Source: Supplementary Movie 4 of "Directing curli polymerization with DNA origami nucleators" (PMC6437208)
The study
The authors work in vitro with purified E. coli curli proteins. They attach the minor curli protein CsgB to a vertex of triangular DNA origami (edge 120 nm, height 1.5 nm), giving "CB-origami", and use it to study how the major curli subunit CsgA assembles. There are no cells in the movie.

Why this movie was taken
It is one of several time-lapse recordings of 2.0 µM CsgA with CB-origami on mica, in liquid (1×TAE, 12.5 mM Mg2+, pH 8.0), by high-speed atomic force microscopy in tapping mode. Single panel, no fluorescent marker; colour is presumably height, brighter being taller (no colour scale is given). The triangles are DNA origami; CsgB itself is not marked. The large white objects are not identified in the paper. About 6 s per frame, about 7 min in total; field 300 nm × 300 nm; scale bar 60 nm. The printed label is a frame number (100 to 170), not a time.

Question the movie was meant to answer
How do individual CsgA assemblies change over time, and how do any changes relate to the position of the origami?

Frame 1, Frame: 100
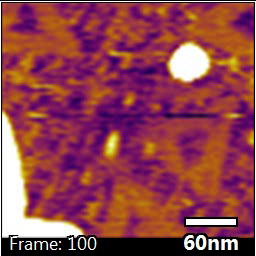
Curli are the amyloid fibres of the *E. coli* biofilm matrix. In the cell, CsgA is secreted largely unfolded, and CsgB, held at the outer membrane, templates its folding into β-sheet-rich fibres, which then lengthen as CsgA adds to their ends. Here a DNA origami vertex replaces the membrane as CsgB's anchor, and 2.0 µM CsgA supplies the subunits. The test is whether individual assemblies grow, pause or shrink, and whether this depends on how close they are to the origami.

At the start, one CsgA assembly probably already exists: a short, tall rod about 30 nm long, lying in a gap between origami. It is elongated along one axis, as a young fibril would be, but its height alone cannot prove an amyloid fold. The origami form low plates. Two of them point a corner toward the rod, one level with its upper part beside the clearest, open-centred plate, the other beyond its opposite end. These corners fade into the mottled mica only some 10 to 20 nm away, so CsgB could be close, though nothing shows attachment. Smaller raised spots nearby may be CsgA oligomers, and the mottling between plates is perhaps loosely adsorbed protein. The very tall bodies could be large aggregates, but their identity is unknown. One frame cannot say whether the rod is growing, or which end would be active.

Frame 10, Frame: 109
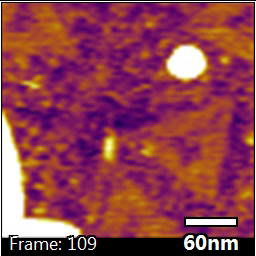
The CsgA rod does not measurably lengthen over these roughly 54 s. Its readings flicker between about 30 and 35 nm; six scans in the middle of the interval agree on about 34–35 nm, and the shorter reading at the end comes with a poorly traced tip. It stays single and holds nearly the same orientation, so it is probably bound firmly to the mica. If it is a fibril, both ends are probably paused. In structural models β-strands stack every 0.48 nm (PMC10192328), so each five-repeat CsgA would add roughly 2.5 nm, and gain or loss of one or two subunits would be hidden in this flicker. A blocked or inactive end would look the same as a pause.

The origami beside the rod is now clearer as a triangle. A small raised spot on its inner flank, some 35 nm from the rod, persists, unlike the many specks that come and go. It could be CsgB or a small CsgA oligomer held there, though height cannot identify it. The triangle's thin corner reaches closer, to within about 15 nm of the rod, but no fibre extends from it or from the spot, and nothing visibly joins them to the rod.

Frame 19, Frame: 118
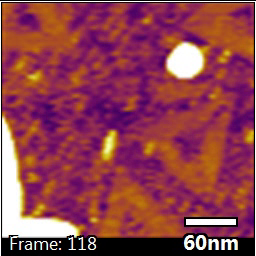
The CsgA rod has not clearly grown. It reads about 34 to 37 nm in most scans, a nanometre or so above the usual reading of the previous interval and well within its flicker. The jump from about 30 nm just before this stretch is recovery from one short reading, because the rod had already measured about 34–35 nm earlier. The last few scans are the longest, mostly at the end level with the side triangle's corner, while the opposite end hardly moves. This could be one added subunit at roughly 2.5 nm or a loose tip settling onto the mica, and the data cannot separate them. If the rod is a fibril, it is best called paused.

The rod leans slightly more, the end beside the triangle tipping toward it by about 5°. The nearby triangle shows no matching skew, so the rod has probably pivoted a little and is not held rigidly. Its body also stands slightly taller than before while the origami keep their height, which hints at a change in the rod rather than in the scan. The raised spot on the triangle's flank stays put without extending, so it shows no sign of nucleating a fibre.

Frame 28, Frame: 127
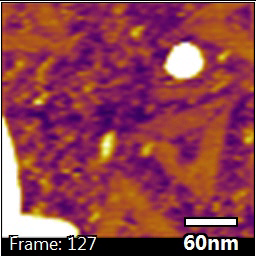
The CsgA rod stays paused. Over about 54 s it reads about 35 to 39 nm, with small fluctuations at both ends that do not add up to growth or shrinkage. Its length at half its height is the same as in the first minute, so any net gain so far is at most about one subunit. If the rod is a fibril, its end has probably adopted a state that cannot readily accept CsgA, but local depletion of subunits is also possible. The rod leans a few degrees further early on and then returns, so it rocks slightly on the mica rather than being locked in place.

The raised spot on the origami's flank also persists without extending. By contrast, a small particle farther from the triangle changes shape repeatedly, and in the last 6 s a similar one lies about 40 nm from where it was. This could be a weakly held CsgA oligomer hopping across the mica, or one leaving and another landing.

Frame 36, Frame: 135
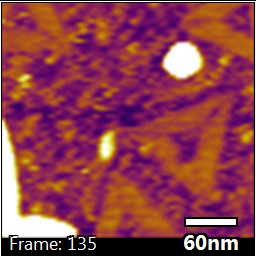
The CsgA rod becomes taller and slightly broader without lengthening. Over roughly 48 s its footprint rises by more than a tenth, ending larger still, and its crest climbs further above the neighbouring origami, whose own height stays constant. Length remains about 35 to 37 nm. A second protofilament or CsgA layer along the side, or a tip that firms up and is traced more fully, could explain this. One end looks a little longer in the two scans before the last, but the extension is then gone, so it does not count as growth. If the rod is a fibril, its ends remain paused. Its lean holds until the final scan, when it begins to ease.

The raised spot on the origami's flank has become lower and smaller, and has stayed mostly so after the first few frames. If it is a CsgA oligomer, it may have lost subunits or flattened. It still seeds no fibre. The triangle's thin corner is traced more fully here and points at the rod across only about 10–15 nm, though no bridge can be established.

Farther away, the mobile particle vanishes from its site as a similar one appears about 27 nm off, within about 6 s, and stays near there. Hopping of a weakly adsorbed CsgA oligomer is plausible, as is exchange with solution.

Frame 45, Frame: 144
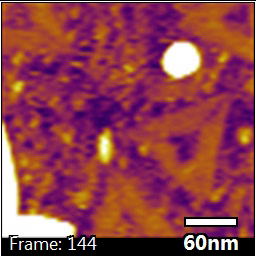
The CsgA rod swings upright while barely changing length. Its lean falls by about 15° over the first 25 s or so and stays small, so the rod can pivot on the mica even after several minutes of attachment. Its length reads about 37 to 40 nm, only 1 to 2 nm above the previous interval and within the scan-to-scan flicker. Because the rod is also taller and slightly wider, its outline is expected to look a little longer, so this is not a convincing growth step. If the rod is a fibril, its ends probably remain in a state that rarely accepts CsgA; one added subunit would be hidden.

The end facing the second origami sits perhaps 1 nm farther out, too little to settle polarity. Low material at origami height continues from that end to the second origami's vertex, less than about 10 nm away, so a gap cannot be resolved.

The side triangle's thin corner still points toward the rod at about 10–15 nm. The raised spot on its flank remains compact, with no fibre emerging.

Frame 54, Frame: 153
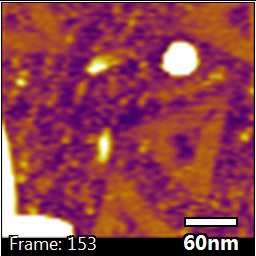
A second large assembly has joined the first, probably by landing from solution rather than growing in place. The mica there showed only small, shifting specks, then from one scan to the next, within about 6 s, a tall body some 30 nm long appeared with a lower tail reaching about 45 nm. The first rod has changed by only a few nanometres in five minutes, so subunit-by-subunit growth at that pace could not build this. A preformed CsgA fibril or aggregate settling on the mica fits better, though very fast nucleation and growth cannot be excluded.

The newcomer's tail widens and splays over the next two scans, suggesting loose attachment or still-settling material; movement during the scan could also smear it. It lies in open mica, some 20 to 25 nm from the nearest visible origami corner, so nothing indicates that anchored CsgB seeded it.

The first rod keeps reading about 37 to 40 nm, still apparently paused. The spot beside the triangle still extends no fibre.

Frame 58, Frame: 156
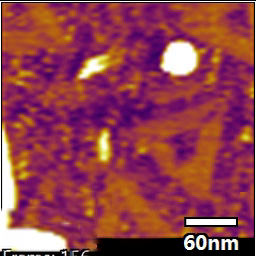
The newly landed CsgA assembly is probably extending or unfolding onto the mica. Over roughly 20 s its tall body goes from about 30 nm to about 45 nm, and its end opposite the tail advances by some 10 nm into open mica. Subunit addition at that end would need about four CsgA at the model spacing, far faster than the first rod's average. However, the body also turns and its tail side divides into roughly parallel strands, so a loose bundle of short fibrils spreading or pivoting as it binds could lengthen the tall part without adding protein. If the new length is kept while the shape settles, growth becomes more likely.

The first rod stays near 40 nm within its flicker, so the two assemblies behave independently in the same solution. The spot beside the origami vertex still seeds no fibre. The apparent retreat of the large unidentified body is a video fault, since the printed label shifts with it.

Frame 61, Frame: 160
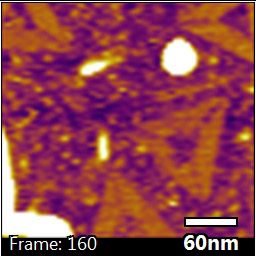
The newcomer CsgA assembly tightens on the mica while keeping most of what it gained. Over roughly 24 s its parallel strands draw together into one narrower body with a single low tail, and it turns slightly. The tall part falls back from about 45 nm to under 40 nm, and the end that had advanced gives back a few nanometres of its gain. Yet that end remains 8 to 10 nm beyond where it landed, and the whole outline, about 55 nm with the tail, still covers about a third more mica than at landing. Spreading and packing of a loose bundle explains the shape change, but the lasting gain also allows added CsgA, or material that was too loose to be traced at first and is now held firmly.

The first CsgA rod ends at about 35 nm, shorter at the end level with the side origami's corner. The preceding frames still show about 38 to 40 nm, and a single short reading cannot distinguish subunit loss from a tip that has lifted or been poorly traced. It is best treated as paused for now.

The spot beside that origami persists without seeding a fibre. A small raised particle is now visible between two origami, but picture corruption there hides when it arrived.

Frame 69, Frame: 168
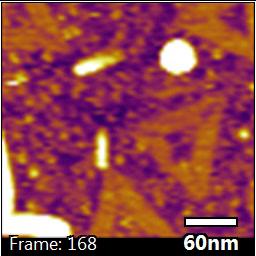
The first CsgA rod makes the only clear growth step so far. It stays near 35–37 nm for about 24 s, then reaches about 45 nm over the next 18 s or so and keeps that length. Its length at half height, flat near 27–30 nm for most of the movie, now rises to about 38 nm, so a taller outline cannot account for the change. About four subunits at the model spacing would suffice. The gain is almost entirely at the end facing the second origami, as expected if one end is more active; in other AFM work, recombinant *E. coli* curli have a fast and a slow growing end (PMC12345197). A long wait followed by a burst fits an end that only intermittently accepts CsgA. The growing tip now meets the second origami's vertex. Because that vertex already lay within about 10 nm, with material of origami height between, contact or nearby CsgB might have helped the burst or played no part. Whether that vertex carries CsgB is unknown.

The newcomer also enlarges, in a single scan interval that coincides with the rod's largest gain. Its tall part goes from about 37 to 50 nm as its low tail fills in, and its footprint grows by about a third. A neighbouring large round body does not broaden, so a blunted probe is unlikely. Subunit addition, further strand packing or capture of loose protein could explain this.

The spot beside the first triangle is fainter and still seeds no fibre. The particle between the origami vanished within about 6 s, so it was only transiently bound.

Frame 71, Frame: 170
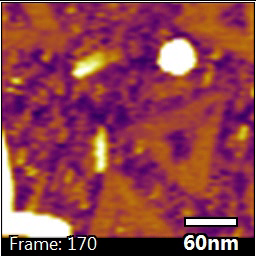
The first CsgA rod is probably still in its growth burst. It goes from about 45 nm to just under 50 nm within some 6 s, then reads just over 50 nm. Two or three added subunits would suffice, but its outline is also more ragged, so uneven tracing could contribute. The tip at the second origami advances in the first of these scans and keeps that position, while the opposite end moves out only in the last, a single reading. The tip now lies against that vertex's flank, though one cannot tell whether it binds there.

The tall part of the newcomer becomes shorter and broader, with lower strands side by side, so the filled-in tail is not kept as tall material. The bundle is clearly loose and rearranging. Its whole footprint, however, stays more than half as large again as at landing, and its blunt end lies about 15 nm farther into open mica, so added or captured CsgA is not excluded.

Over the roughly 7 min, the first rod held about 34 to 40 nm for almost all the time, changing mainly in height and tilt, and then gained some 12 to 15 nm in about the last 36 s, at the end facing the second origami's vertex. The spot beside the first triangle never seeded a fibre. An existing CsgA fibril can therefore stay idle for minutes and then elongate quickly up to an origami; how this rod nucleated, and whether the vertex helped, remain unknown.

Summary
CsgA is the main subunit of curli amyloid. Folded CsgA at a fibril end templates newly arriving subunits, and CsgB normally starts this process. Here a rod, probably a CsgA fibril, was already present in frame 100. It read about 34–35 nm by frame 103 and stayed between about 34 and 40 nm until frame 164 (6.4 min), with no resolvable growth step. During this long pause it stood progressively taller relative to the origami, broadened slightly around frames 130–144, and swung about 15° upright around frames 135–139. It then extended to about 45 nm by frame 168 and about 50 nm by frame 170 (7 min), nearly all at one end. One long wait followed by a burst suggests an end that accepts CsgA only intermittently. A second assembly appeared within one scan, about 6 s, near frame 151 (5.1 min), far too abruptly for subunit addition at the first rod's pace. It probably landed preformed, then spread, tightened and spread again as a loose bundle, ending with a footprint more than half as large again as at landing. A small raised spot beside one origami triangle persisted without producing a fibre. Other particles came and went, consistent with weakly bound protein.

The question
The movie answers it partly. Change over time is clear: one CsgA rod stayed nearly constant in length for over 6 min and then lengthened by some 12–15 nm in about 36 s, best shown by frames 103, 127, 144, 164 and 170. Frame 152 onward shows an arriving assembly that rearranges and enlarges, by growth, capture or better tracing. The relation to origami is suggestive. The growing end advanced onto the vertex of a second origami, and the authors describe this movie as a typical "arrival mode" of elongation. That vertex already lay within about 10 nm before the burst, with no resolved gap, so the movie cannot say whether contact or CsgB triggered growth or whether the tip merely met the origami. CsgB is unmarked, the rod's nucleation was not seen, and one growing rod cannot establish a spatial rule.

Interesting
1. Growth is probably polar. In the final burst almost all the gain lies at the end facing the second origami, while the other end holds its place until a single last reading. Elsewhere, recombinant *E. coli* curli have a fast and a slow growing end (PMC12345197). Alternatively, the nearby vertex may favour that end, or the mica may block the other. I am moderately sure. Test by tracking many rods against fixed origami, with and without CsgB, on different surfaces.

2. The rod becomes taller well before it lengthens, rising gradually until about frame 136 while the origami plates stay at constant height. Side-by-side protofilament addition or a firmer fold could explain this, as could a changing tip. Confidence is low to moderate. Test with calibrated height profiles, using origami thickness as the reference.

3. The newcomer's shifting strands suggest that short CsgA fibrils associate before binding firmly, so matrix might also build by capture of preformed pieces. Its largest late gain coincides with the rod's burst, which could mean a shared change such as more available CsgA, or chance. Arrival is fairly secure, strand identity less so. Test by filtering or centrifuging CsgA beforehand, adding labelled preformed fibrils, and imaging faster at lower force.

